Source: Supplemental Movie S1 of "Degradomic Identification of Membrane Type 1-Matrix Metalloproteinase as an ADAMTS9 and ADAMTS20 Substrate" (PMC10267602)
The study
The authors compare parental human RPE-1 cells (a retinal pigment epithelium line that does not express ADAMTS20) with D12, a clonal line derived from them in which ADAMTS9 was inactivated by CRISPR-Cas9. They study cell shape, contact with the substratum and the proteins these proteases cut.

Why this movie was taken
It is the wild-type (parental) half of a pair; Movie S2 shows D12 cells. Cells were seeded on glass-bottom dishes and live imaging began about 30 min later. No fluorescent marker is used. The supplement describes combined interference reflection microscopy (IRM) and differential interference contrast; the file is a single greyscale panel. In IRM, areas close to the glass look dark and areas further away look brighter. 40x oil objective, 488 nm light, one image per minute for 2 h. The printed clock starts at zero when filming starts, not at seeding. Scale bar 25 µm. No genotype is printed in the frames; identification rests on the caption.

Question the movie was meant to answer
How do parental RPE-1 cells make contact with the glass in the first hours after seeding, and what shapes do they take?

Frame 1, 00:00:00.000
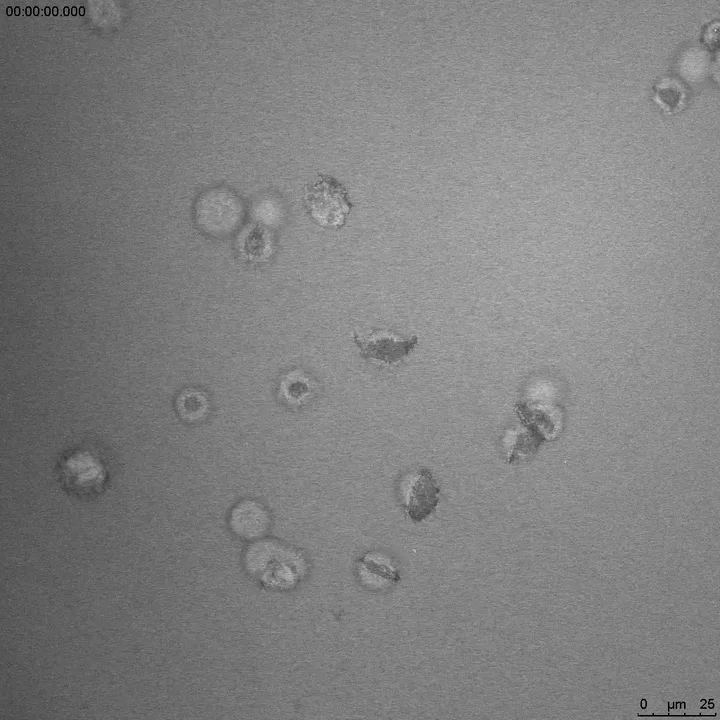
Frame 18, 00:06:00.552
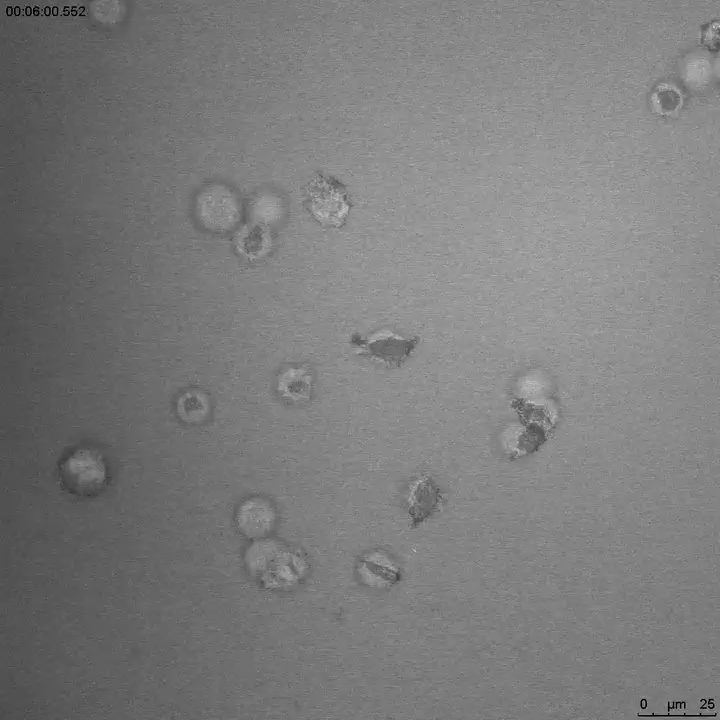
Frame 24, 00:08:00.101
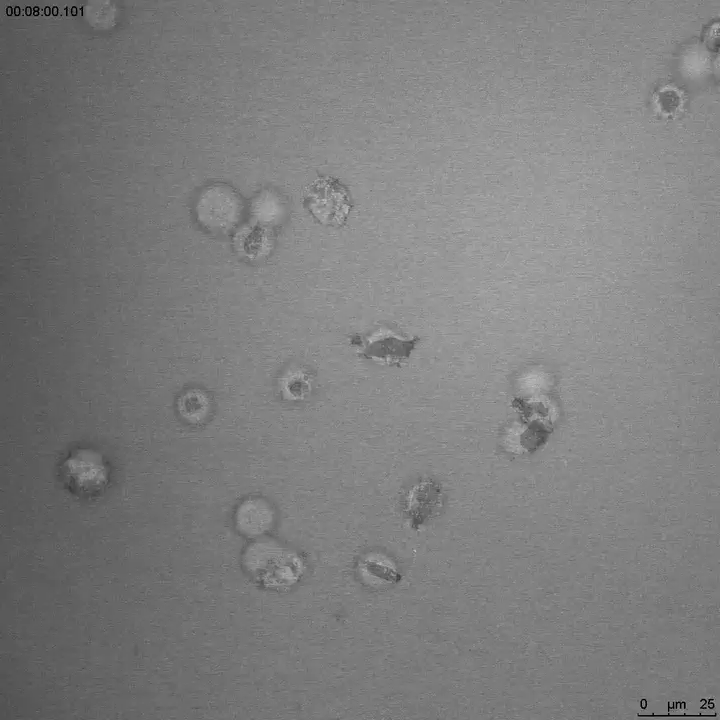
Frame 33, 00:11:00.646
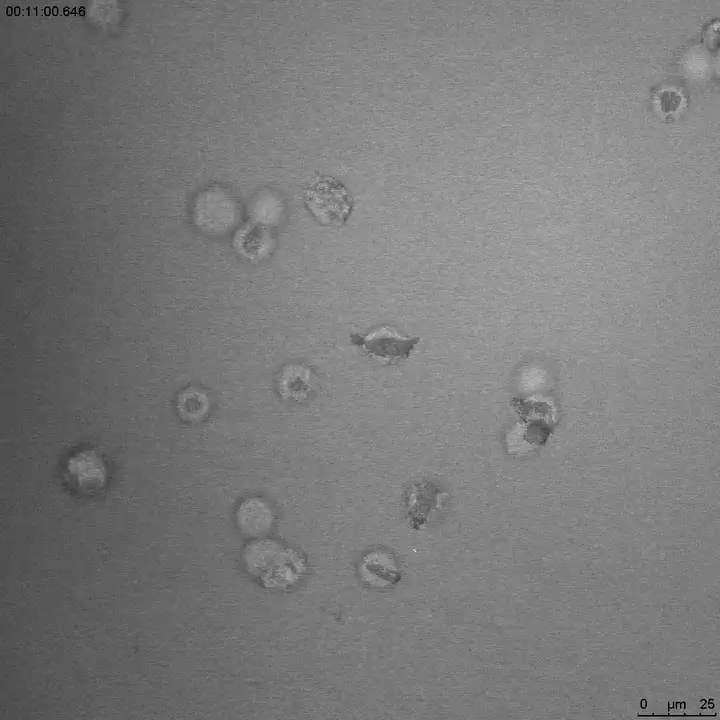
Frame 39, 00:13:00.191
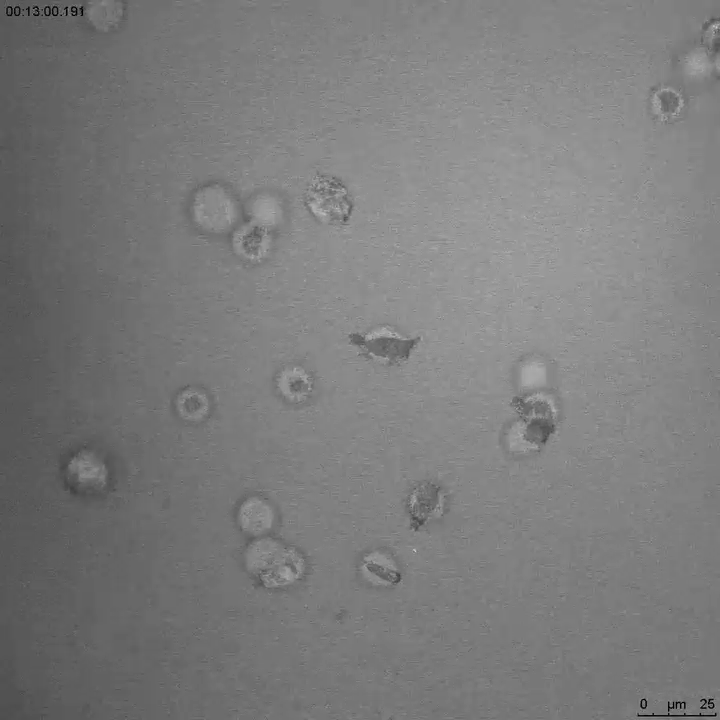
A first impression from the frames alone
An ungripped sphere orbits its neighbours in one direction for over an hour, then grips within minutes of coming to rest. Seen: the sphere starts above the cluster, then lies on its left (about 00:48), lower left (about 01:05) and below it (about 01:12). This is roughly half a turn, always in the same sense, in bursts and with no dark footprint. It stays near one spot from about 01:16 and gains a central contact at 01:22–01:25. Neighbours' footprints and bodies also rearrange during the bursts. Established: integrin clustering needs sustained closeness to the substrate. Inference: traction from attached neighbours swings the sphere through a cell-cell tether, and adhesion starts only once relative motion stops. Neighbours could therefore both hold a cell near the glass and delay its attachment. The settling order is clear, but this is one cell.

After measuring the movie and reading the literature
A turning cell pair carries an unattached sphere
In one cluster of freshly seeded human RPE-1 cells, a round cell that had not yet gripped the glass was swung about half a turn as the pair of attached cells it touched turned around, and standing still did not explain when it finally gripped.

What could not be tested comes first: no junction marker, adhesion block, height channel or second cluster exists, so tether and motor are inferred, and everything below concerns one sphere in one cluster.

Cells settling on glass are expected to drop, touch and grip for themselves. Here a sphere without a footprint travels round its neighbours for over an hour first. The movement is real. Its bearing about the neighbour it touches changes by about 180 degrees, mostly counter-clockwise (55 of 82 steps), by about 01:22. The largest burst is 12.5 um in one minute at 01:09, when none of five other spheres moved more than 0.81 um. Dark contact appears at about 01:22-01:24.

The first reader's picture needs two changes. First, the neighbours are not a fixed hub: they exchange places, their axis turning about 235 degrees in the same sense (repeated by automatic fit). The sphere stays 12.8 +/- 0.5 um from the same neighbour. Five-minute turns of pair and sphere correlate at 0.84-0.85, and at 0.61-0.71 without the 01:09 jump, beyond every time-shifted control. The simplest account is a turning pair carrying a passenger. The joint is loose: minute-scale correlation is weak, the pair turns further than the sphere, and at 01:09 the sphere swung faster than the pair.

Second, coming to rest does not explain gripping. Two of the sphere's three rests, 19 and 15 minutes, were longer than the last yet gave no contact. Four other initially ungripped spheres, moving 0.13-0.29 um per minute, gripped after 34, 82 and 104 minutes or not within 2 h. These mostly sat beside other cells, so truly lone spheres remain untested. Settling towards the glass fits better: centre brightness fell before contact in this sphere and in three of three other grippers, and stayed high in the one that never gripped. Edge sharpness, however, rose clearly in only two of the four grippers, so height remains a suggestion.

In Movie S2 two contact-poor D12 pairs turn by 80-110 degrees amid drifting medium. Pairs can thus turn passively, which weakens neighbour traction as the motor. Movies S3-S4 show spread cells.

The paper shows the cluster only at time zero and does not report rotation or carrying. Rotating cell pairs are well known. What is left is a passenger carried before its first contact, seen once: a modest new case of a known kind.

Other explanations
1. Sphere orbits fixed neighbours (first reader's picture): against, the A-B axis itself turns about 235 deg. 7%.
2. Medium flow or stage shift moves the cluster: for, S2 shows drifting cells and debris and turning loose pairs, so contact-poor pairs can turn passively. Against, in S1 0 of 5 other spheres, ungripped ones included, moved over 0.81 um when this one moved 12.5. 8% as main cause in S1.
3. Motion delays grip and stopping triggers it: for, contact in this one cell followed 8-10 min of rest. Against, 2 of its 3 rests, the longer ones, gave no grip; 4 of 4 slow initially ungripped spheres (mean 0.13-0.29 um/min) still waited 34, 82, 104 and over 120 min. They are mostly in clusters, so a true lone ungripped sphere could not be tested: the only lone one tracked was already gripped at img 0. A permissive effect of rest is not excluded. 15%.
4. Sphere crawls over A by its own activity: could add to the 44 deg swing at 01:09 and the drift between bearings; no protrusion seen. 12%.
5. Contact present but missed: against, the same count finds contact in 4 other cells. 3%.

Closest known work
PMC10259515 (opened, passages): zebrafish hair-cell pairs invert by up to 180 deg; it cites rotating mammalian pairs in vitro (Brangwynne 2000; Huang 2005, not opened) that need motility, cell-cell coupling and confinement. Same: a coupled pair turning persistently in one sense. Different: unconfined, freshly seeded RPE-1 cells on glass. 
PMC9943890 (not opened, search abstract only): freely expanding T84 colonies rotate without confinement; colonies rather than a pair. 
PMC10267602 (opened): same movie, initial contacts only. 
What is left as new: one ungripped third cell carried by the turning pair before its own first contact. Ten keyword searches of titles and abstracts found no such report, a weak negative.

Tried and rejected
Principal axis of a texture mask as a measure of the A-B axis: unstable, did not reproduce the turn, dropped for the two-disc fit. First sphere track lost the cell at img 69; redone with a hand-set restart there. S2 automatic tracks of the fast free pair and two lone cells failed; that pair is read by eye, the upper-right pair by track (separation 41-51 px). Correlation of uneven hand-annotation steps gave only 0.29, replaced by even intervals with a shift null. Edge sharpness as a height measure: no clear rise in 2 of 4 grippers. Shared handedness across clusters: not tested. Motion as the main cause of delayed grip: rejected.

